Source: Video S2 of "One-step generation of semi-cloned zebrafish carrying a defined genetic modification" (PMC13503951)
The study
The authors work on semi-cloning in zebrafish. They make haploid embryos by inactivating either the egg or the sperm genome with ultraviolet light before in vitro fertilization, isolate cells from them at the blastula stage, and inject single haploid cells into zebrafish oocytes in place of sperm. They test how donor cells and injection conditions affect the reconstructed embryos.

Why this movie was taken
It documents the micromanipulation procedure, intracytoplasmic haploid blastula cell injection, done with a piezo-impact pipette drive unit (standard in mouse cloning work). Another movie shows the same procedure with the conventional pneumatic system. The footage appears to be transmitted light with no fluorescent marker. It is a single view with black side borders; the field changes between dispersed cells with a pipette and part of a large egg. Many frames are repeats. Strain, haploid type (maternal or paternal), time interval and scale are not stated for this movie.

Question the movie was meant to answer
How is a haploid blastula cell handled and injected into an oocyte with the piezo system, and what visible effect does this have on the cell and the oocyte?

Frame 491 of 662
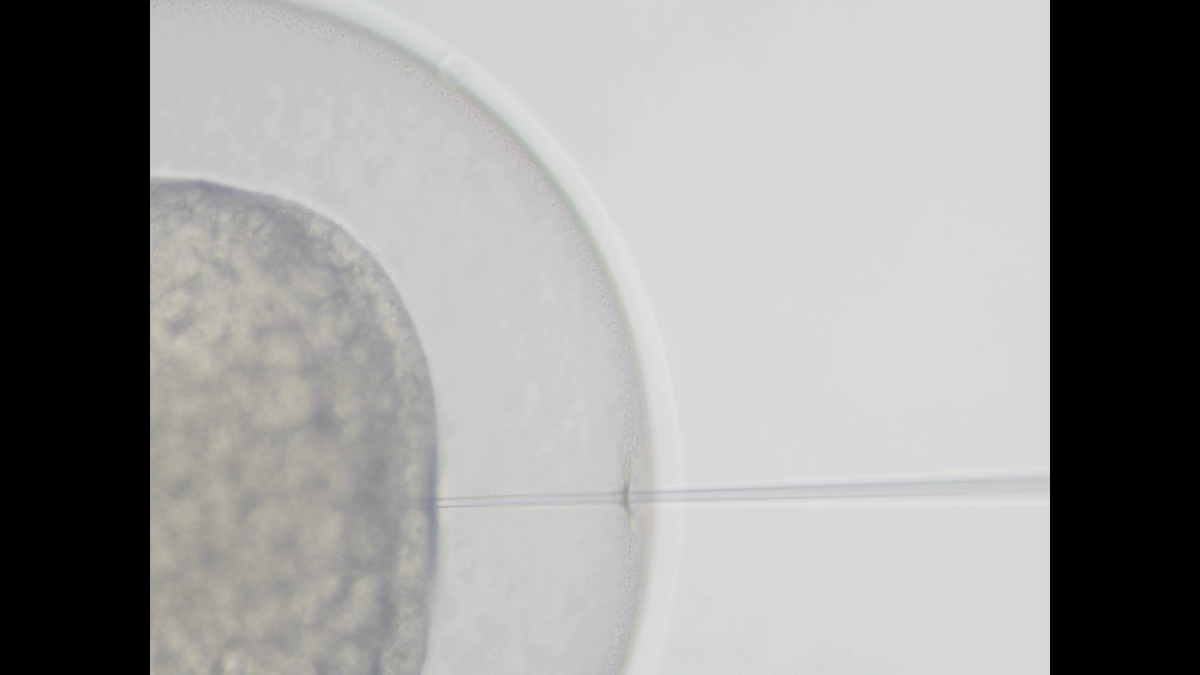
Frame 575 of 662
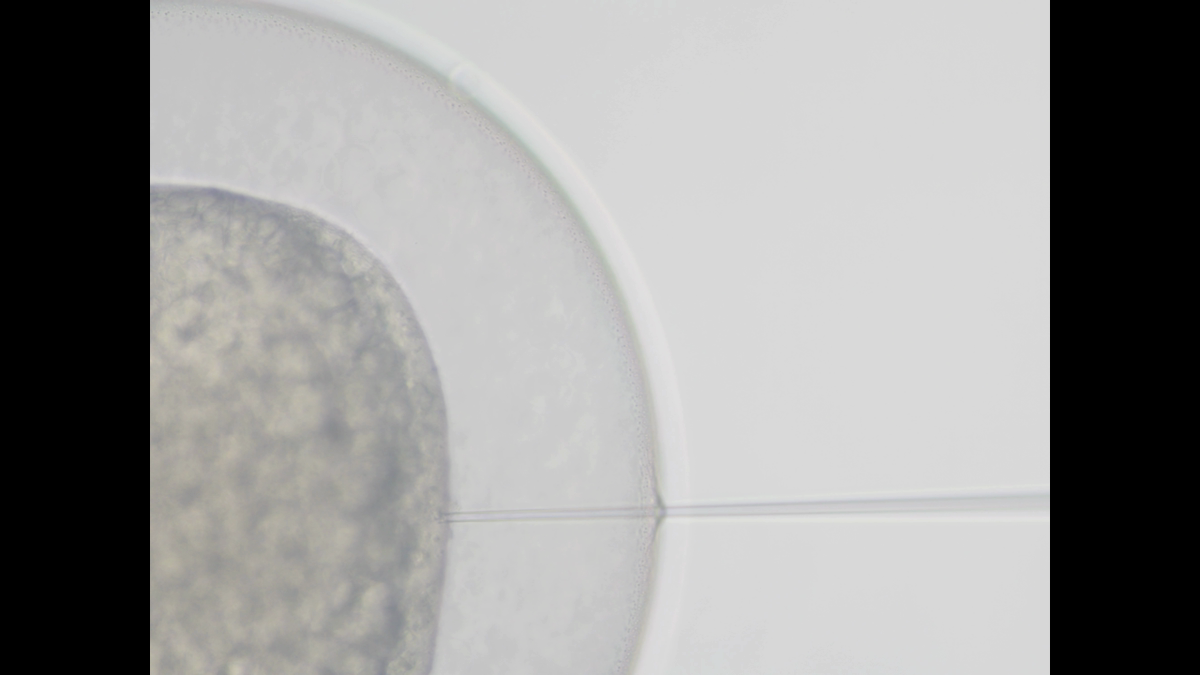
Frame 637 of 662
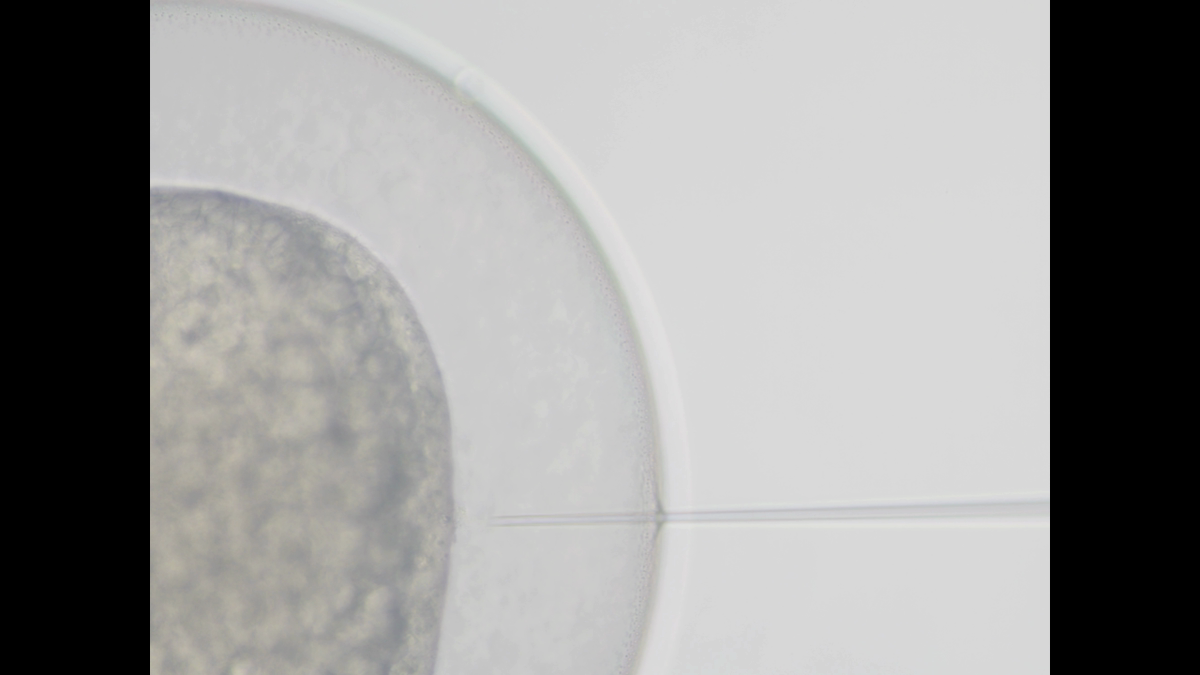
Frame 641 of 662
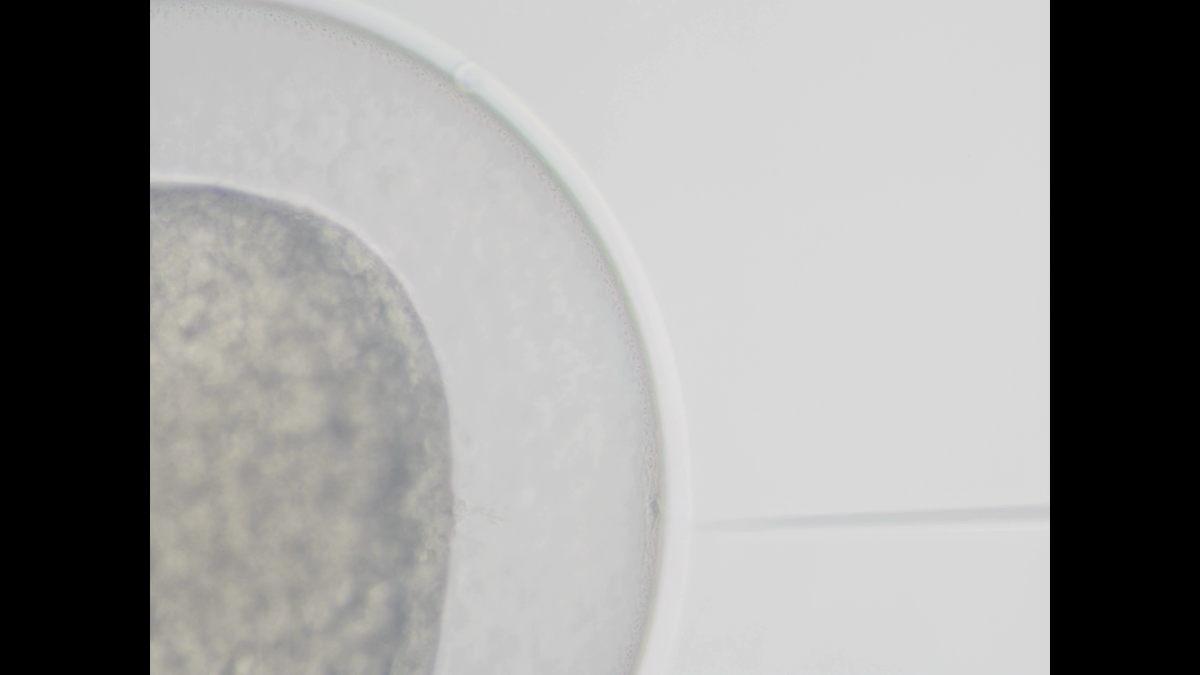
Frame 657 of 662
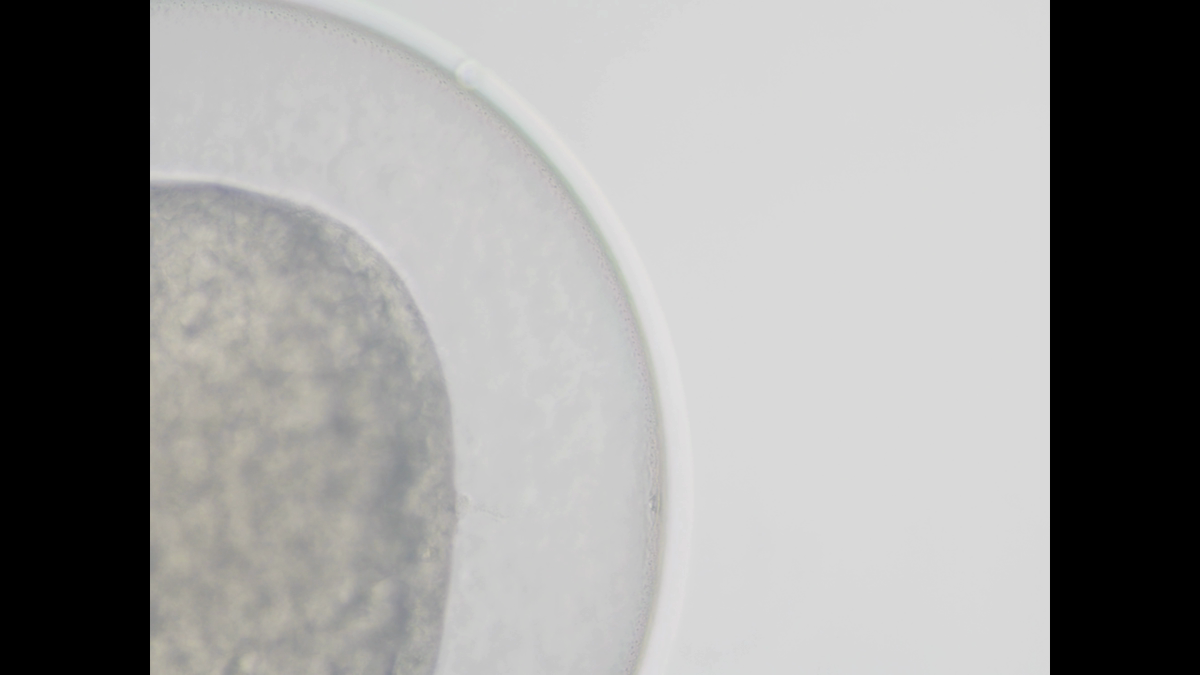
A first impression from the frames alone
Small attached protrusion with a wispy strand left at the entry point. Seen: a grainy patch appears beside the glass only after the lumen contents have been expelled. It stays on the egg when the pipette leaves, and at 641-657 it shows as a pale rounded protrusion with a strand into the fluid. It is smaller than a donor cell and neither grows nor drifts. Known from other eggs: wounded membranes reseal with vesicle material and can extrude cytoplasm. Inference: it could be extruded ooplasm, a membrane tether, or part of the donor (membrane, cytoplasm, even chromatin) caught at the wound. If donor material stays outside, a delivery scored as successful could be incomplete, giving a hidden cause of failed reconstructions. The focus changes at withdrawal, so the time when it became rounded is uncertain.

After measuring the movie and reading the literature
Small blob left where the needle entered
In the one filmed egg, a small grainy blob and a thin wisp stayed at the puncture when the needle was withdrawn; they are most likely ordinary leaked or pulled-out egg material, and the movie cannot show whether any of the donor cell is in them.

What cannot be tested comes first. There is one egg, no label for donor DNA or membrane, and no mock injection. So what the blob is made of, and whether it matters, stays unknown.

The blob itself is real (1 of 1 egg). With frames aligned on the egg cortex, the site is smooth before injection (texture 0.56-0.63, control 0.49-0.51). Beside the glass it stays at control level through frame 557, then rises from 1.1 to 1.9 at 561-573. Over those frames the tip first steps back by about 5 px. After withdrawal a rounded body about 14-16 px wide stays on the egg with a strand in the fluid (2.2-2.7 against about 1.0-1.1). A donor cell is about 20 px at the same magnification.

Some measurements limit this. The narrow onset box is contaminated by the egg edge before injection, and its value dips at 625-637. Focus and position jump together between 639 and 641, so rounding was not filmed. A different small bump was already on the egg about 27 px away. Donor release was not timed: a lumen interface advances about 50 px by 409, then is hidden.

The simplest reading is injury exudate, ooplasm or membrane squeezed or drawn out by the retreating glass. The pneumatic movie cannot confirm or deny it. By eye a streak joins egg and tip, but measurements found no rise, and a positive control shows its noise would hide this blob.

Donor debris is possible because the protocol breaks the donor membrane on purpose, though the patch starts beside the shaft and no plume is seen at its mouth. As a main cause of failed reconstruction it is weak: 16 of 39 piezo embryos scored at 1 dpr were parthenogenetic, but 27 of 29 carried donor genome with M-phase donors. These are survivors, so rare loss remains possible.

The paper says piezo reduces trauma and mentions no residue; Table S1 and Figs S3, S5 and S6 show no egg at injection. The nearest opened paper injects goldfish eggs by the same route, and the passages read report no residue. What is left is one filmed example of an expected kind of wound residue, and a simple control: label the donor, inject medium alone, and look at the entry site.

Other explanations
1) Donor debris outside the egg (membrane, cytoplasm or chromatin), about 20% in all, of which chromatin about 5%. For: donor membrane is deliberately broken at pickup; body is granular and at most about a third of a donor cell's volume if both are spheres. Against: the patch starts beside the shaft, not at its mouth, and no plume or debris is seen on the tip. As a general cause of failure: 16 of 39 piezo embryos scored at 1 dpr were parthenogenetic, but 27 of 29 carried donor genome with M-phase donors. That points to cell-cycle stage, but counts survivors only and does not test this egg.
2) Polar body or fertilization-cone-like swelling, about 7%. For: under the micropyle of an activated egg. Against: onset with tip retraction, grainy strand. Not tested with a DNA stain.
3) Pre-existing object, focus or compression artefact, about 3%. For: focus jump at 639-641. Against: smooth before injection, patch present on both sides of the jump, moves with the egg.

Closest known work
Nearest opened: PMC2889862 (passages), goldfish cell injection through the micropyle. Same: route, single donor cell, pricking and medium controls. Differs: non-activated eggs; whole fin cells that rupture inside the oocyte; the passages report no residue at the wound; pricking alone left 90% hatching.
PMC6713701 (opened, passages): goldfish donor DNA traced on sections after the same route, classed as ooplasm, boundary or yolk; polar bodies counted, with two in some controls and clones. Differs: no external plug described in the passages.
PMC11684642 (opened, passages): zebrafish cloning protocol, broken cell injected through the micropyle; no leakage in the passages.
PMC12401136 and PMC6636100: abstracts only, piezo damage to bovine oolemma and single-cell wound repair.
Left as new: only one filmed example of a residue at a zebrafish micropylar injection wound. That punctured eggs exude material is established knowledge, not found by me in an opened fish paper.

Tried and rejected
Same object as the pre-injection bump: rejected, about 27 px apart and both visible. Focus-only or compression ghost: rejected for the patch, open for the strand's detail. Lumen kymograph to time donor release: failed, chorion shadow dominates. S1 streak by edge strip: failed, before and after overlap. S1 protrusion by texture: no rise (6.0 to 5.6), but the half-resolution positive control shows S1 noise would hide it. Narrow early texture box: contaminated before injection, so replaced in a check.

